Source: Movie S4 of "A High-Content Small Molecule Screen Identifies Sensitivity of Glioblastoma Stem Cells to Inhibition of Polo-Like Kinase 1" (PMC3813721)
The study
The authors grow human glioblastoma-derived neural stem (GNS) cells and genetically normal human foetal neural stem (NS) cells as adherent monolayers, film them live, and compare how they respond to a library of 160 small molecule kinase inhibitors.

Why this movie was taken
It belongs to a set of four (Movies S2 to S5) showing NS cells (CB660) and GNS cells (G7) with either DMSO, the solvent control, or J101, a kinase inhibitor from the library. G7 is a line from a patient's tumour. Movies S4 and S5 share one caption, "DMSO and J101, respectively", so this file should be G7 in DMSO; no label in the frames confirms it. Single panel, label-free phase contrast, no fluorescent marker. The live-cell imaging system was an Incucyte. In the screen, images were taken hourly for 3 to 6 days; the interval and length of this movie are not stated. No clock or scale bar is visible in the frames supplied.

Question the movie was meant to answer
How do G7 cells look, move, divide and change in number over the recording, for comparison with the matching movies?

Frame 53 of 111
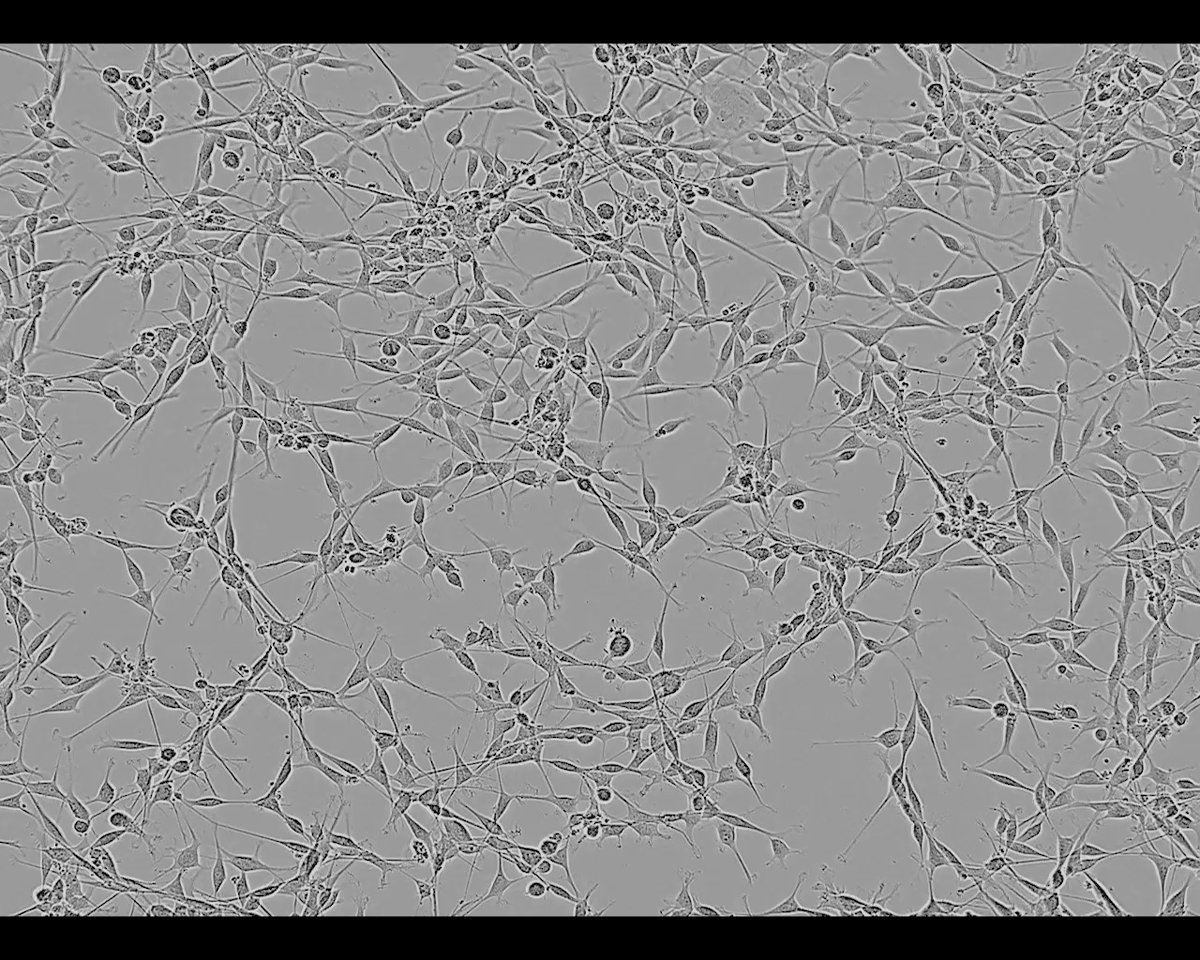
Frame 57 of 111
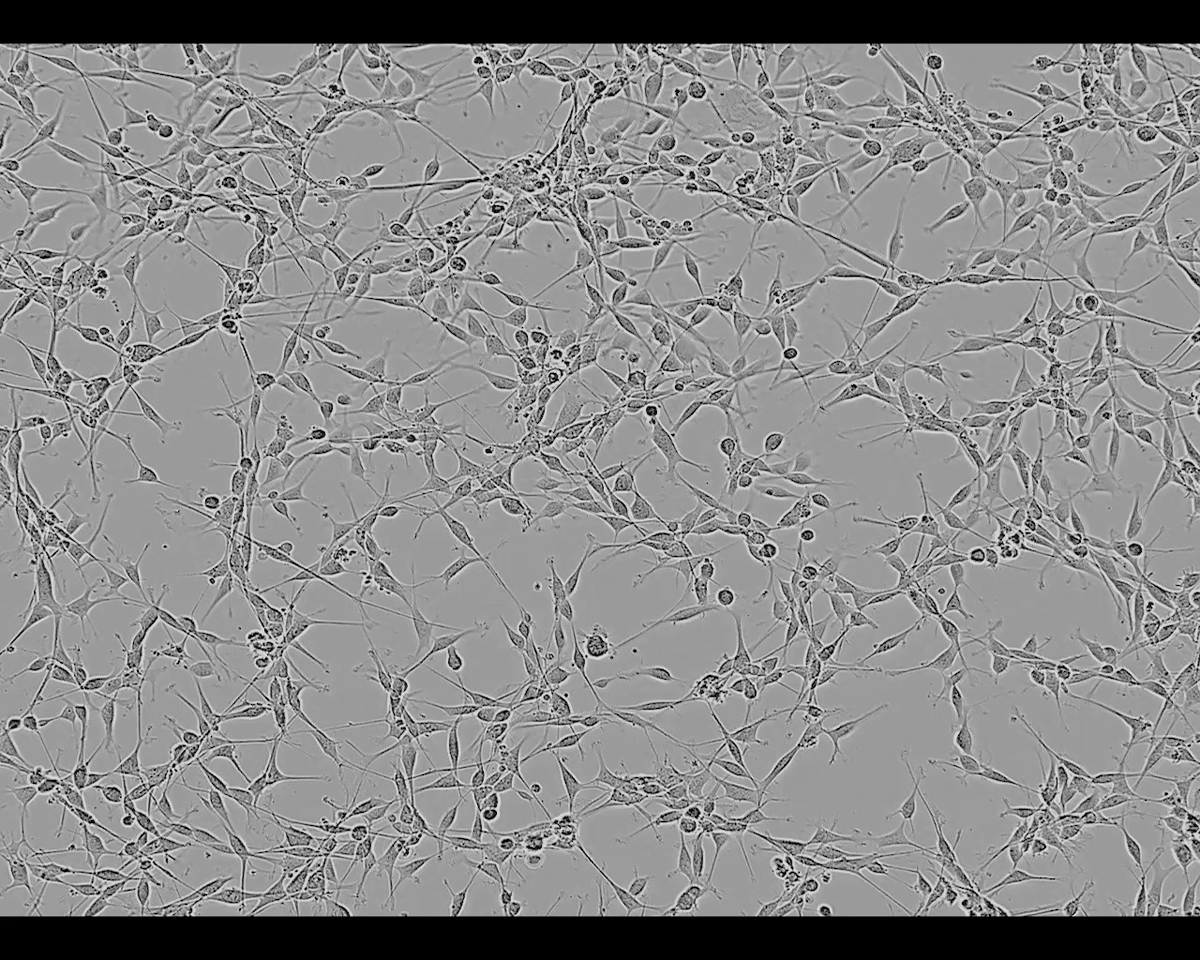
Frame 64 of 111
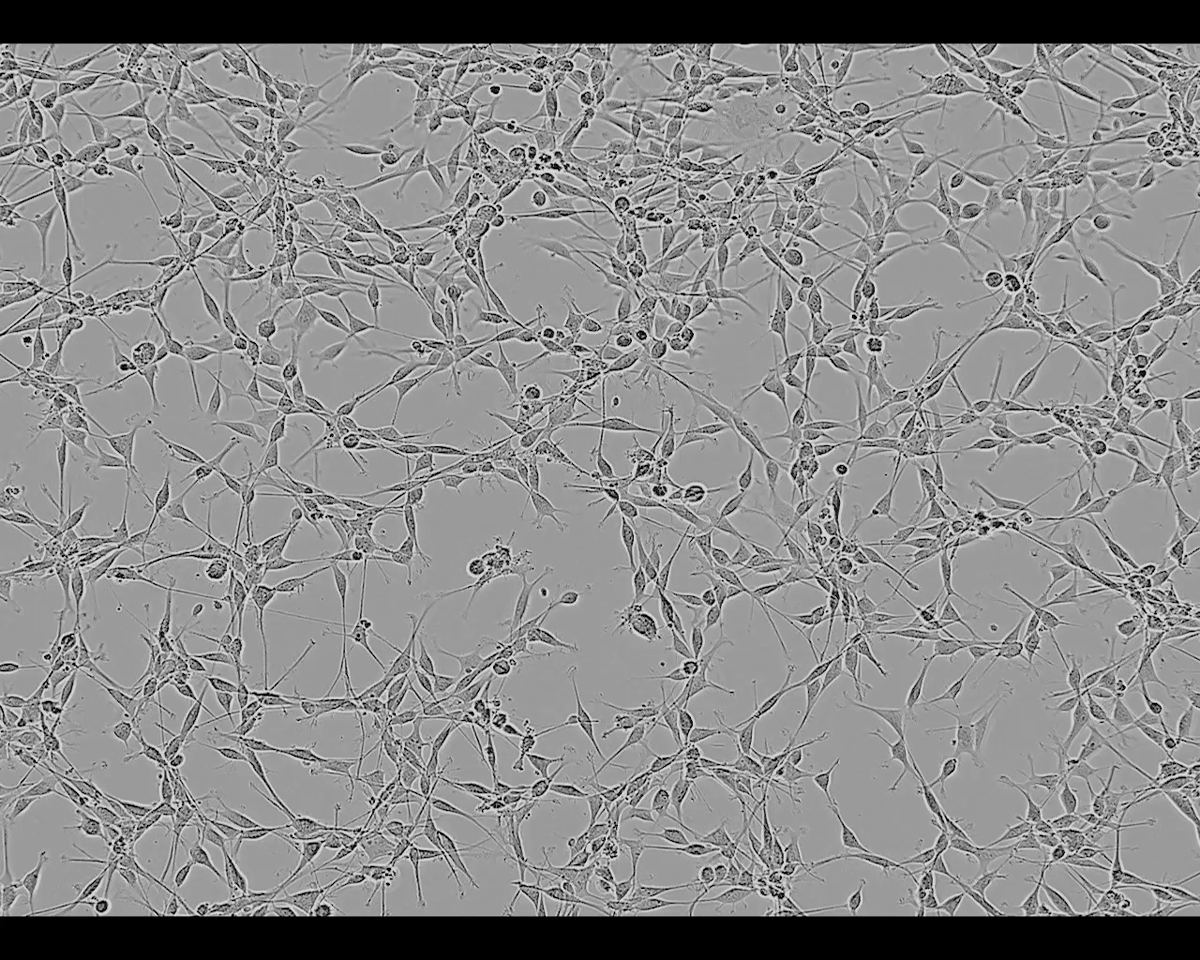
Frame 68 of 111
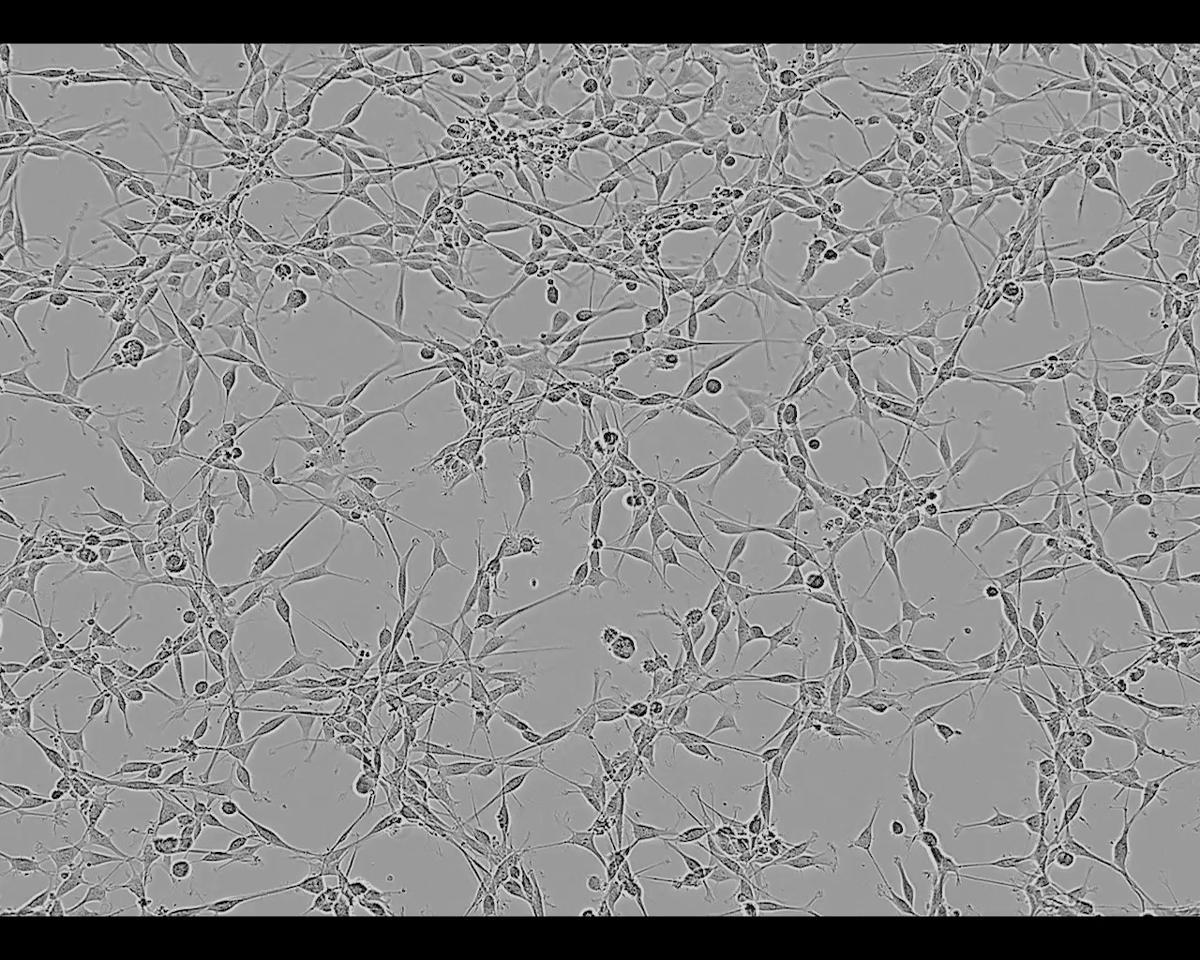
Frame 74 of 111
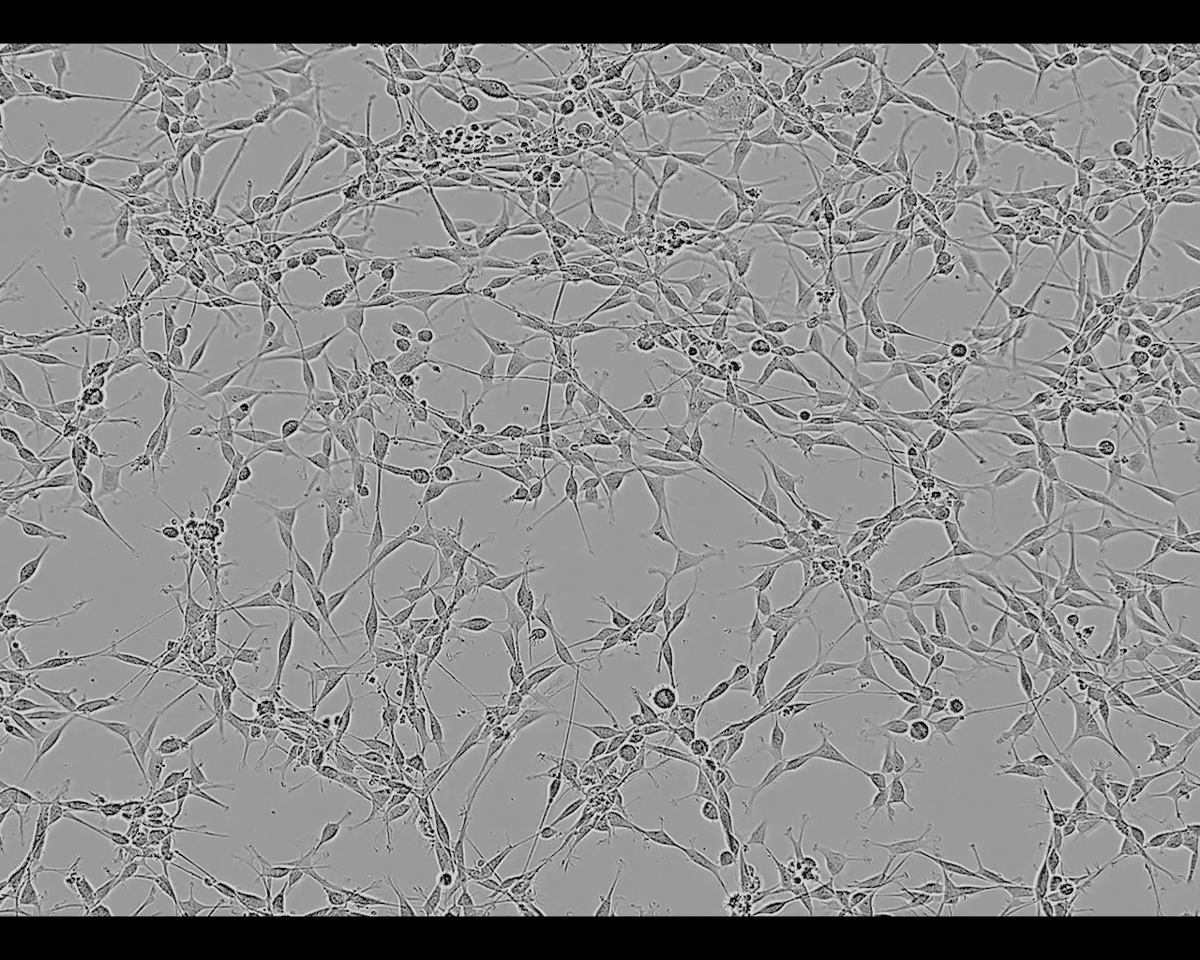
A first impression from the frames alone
Oversized, vacuolated cell repeatedly rounds and re-grips for half the movie without dividing, fragmenting or leaving. Seen: a round cell clearly wider than ordinary rounded cells stands out at 53-60, is oval or partly spread at 63-64, round at 67-68 and 73-79, tapered at 94, round at 96, elongated with a ring-like inclusion at 100, and round with several clear compartments at 102-111. It stays within a small part of the field while the mesh around it is rebuilt many times, and no two daughters appear. A broad cell in the strand at almost the same place at 51 may be its earlier, attached form. Inference: repeated partial re-attachment argues against one continuous mitotic arrest. Persistence argues against ordinary rapid apoptosis. Candidates are a polyploid cell after mitotic slippage, a cell with an engulfed neighbour (entosis or debris uptake), or methuosis-like vacuolation, a macropinocytic state known from glioblastoma cells with activated Ras. Nobody would expect a weakly attached cell to hold its place so long. Identity is least secure at 85-89, where a smaller dark round cell lies nearby.

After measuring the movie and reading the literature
An oversized tumour cell lingers and gains vacuoles
In an apparently untreated glioblastoma culture, one unusually large cell seems to stay near the same place for about half the movie, changing between round and partly attached shapes and gaining clear bubbles late on, but two images break the track, so a division or a swap of cells there cannot be ruled out.

What the finding most needs is an unbroken track with no division, and that is missing: in 2 of 30 images (frames 85 and 87) only a smaller cell is at the site, and no nuclear label exists to read ploidy.

The rest of the observation stands, for one cell. The movie repeats images, with 52 distinct ones. A broad, partly attached cell at frames 49-51 rounds with retraction threads at 53, puts out processes at 55, tightens at 59, tapers at 61, protrudes at 64, rounds at 72-79, tapers at 94, spreads into a spindle at 100 and rounds again to the end. It shifts about 92 px. It measures 19-25 px in 28 of 30 images, against a median of 13.6 and a 95th percentile of 17.7 px for 460 other round objects, of which 6 exceed 20 px. Successive strangers at one site are therefore unlikely (inference).

Several measurements go the other way. At frame 85 the compact 17.9 px cell has a 16.8 px round neighbour, close to what two daughters would measure; but small companions were already there at 83. My detector missed the hand-picked cell in 3 of 17 images, when attached or oval, so a flattened large cell at 85-87 could have escaped. The cell after the gap is larger (median 23.8 against 21.4 px). One object of 25 px lies about 77 px off at frame 104.

Vacuolation is late: bright interior pixels have a median of 4 through frame 89 and 24.5 from 91, with 8 of 10 late images above all 19 early ones. Rounding came first by about 18 images, the reverse of published drug-induced methuosis. A small cell touches it at 66-68, but no engulfment is seen.

The full sequence recurs in 0 of 3 comparable movies sampled; a large lasting cell appears in 1 of 3, S5. In S3 a large round cell is replaced by three rounded bodies, so a division of a large cell can be visible by eye.

Best reading, about 50%: a spontaneously enlarged, poorly attached cell, possibly polyploid. Size, shapes and bright compartments are seen; ploidy, cause and decline are untested. The nearest paper opened, PMC9865596, already reports giant cells in untreated glioblastoma lines. The searched text and Figures 1-3, S2 and S3 do not report this cell, though S2 shows an unremarked vacuolated neighbour in another line. New is only one cell's time course.

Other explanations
(1) Mitosis with failed cytokinesis at f83-89: about 15%. For: compact dark 17-18 px cell and a 16.8 px neighbour at f85, larger cell and vacuoles afterwards. Against: companions already present at f83; single compact cell at f87. It would yield a binucleate cell. (2) Identity switch: an ordinary mitotic cell at f85-87 with the large cell flattened or oval, or a different large cell after f89: about 15%. For: size step, detector misses such shapes (3 of 17). Against: a large cell returns to the same site. (3) Engulfed neighbour or debris: about 10%. For: small blebby cell touching at f66-68, ring-like inclusion at f100. Against: no engulfment seen; vacuole rise about 11 images after contact. (4) Methuosis or other macropinocytic vacuolation: about 5%. Against: published order is vacuoles then rounding, here rounding precedes by about 18 images; no rupture. (5) Continuous mitotic arrest, ordinary apoptosis or other: about 5%. A lifted, defocused cell at f87 remains possible under any of these; the halo test did not decide it.

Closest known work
Nearest opened: PMC9865596 (passages). Same: pre-existing polyploid or multinucleated giant cells in non-irradiated glioblastoma lines (U-87, LN-229; few in U-251). Differs: fixed staining, other lines, no single-cell shape history. PMC3118192 (passages): drug-induced methuosis in U251, lucent vacuoles within 4 h then rounding and detachment; opposite order. Not opened, abstract only: PMC4562906 (H-RasV12 mitotic slippage and multinucleation), PMC9957731 (time-lapse of polyploid giant cancer cells), PMC10907354 (entosis review). Left as new: only the described time course of one unlabelled cell in a G7 DMSO movie.

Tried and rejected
Whole-frame drift: spurious peaks. Two detector runs on the main movie printed nothing, probably timed out; rerun with a stricter threshold on sampled images. That detector missed the cell in 3 of 17 images where it was hand-measured above 19 px, so counts of large cells are lower bounds. Other movies used a looser threshold and few frames, so no rates are compared. Halo width did not decide defocus at f87. Link before f49 not secured. Vacuole score not measured on control cells. Motility relative to neighbours not measured, so 'holds its place' is not tested against them.

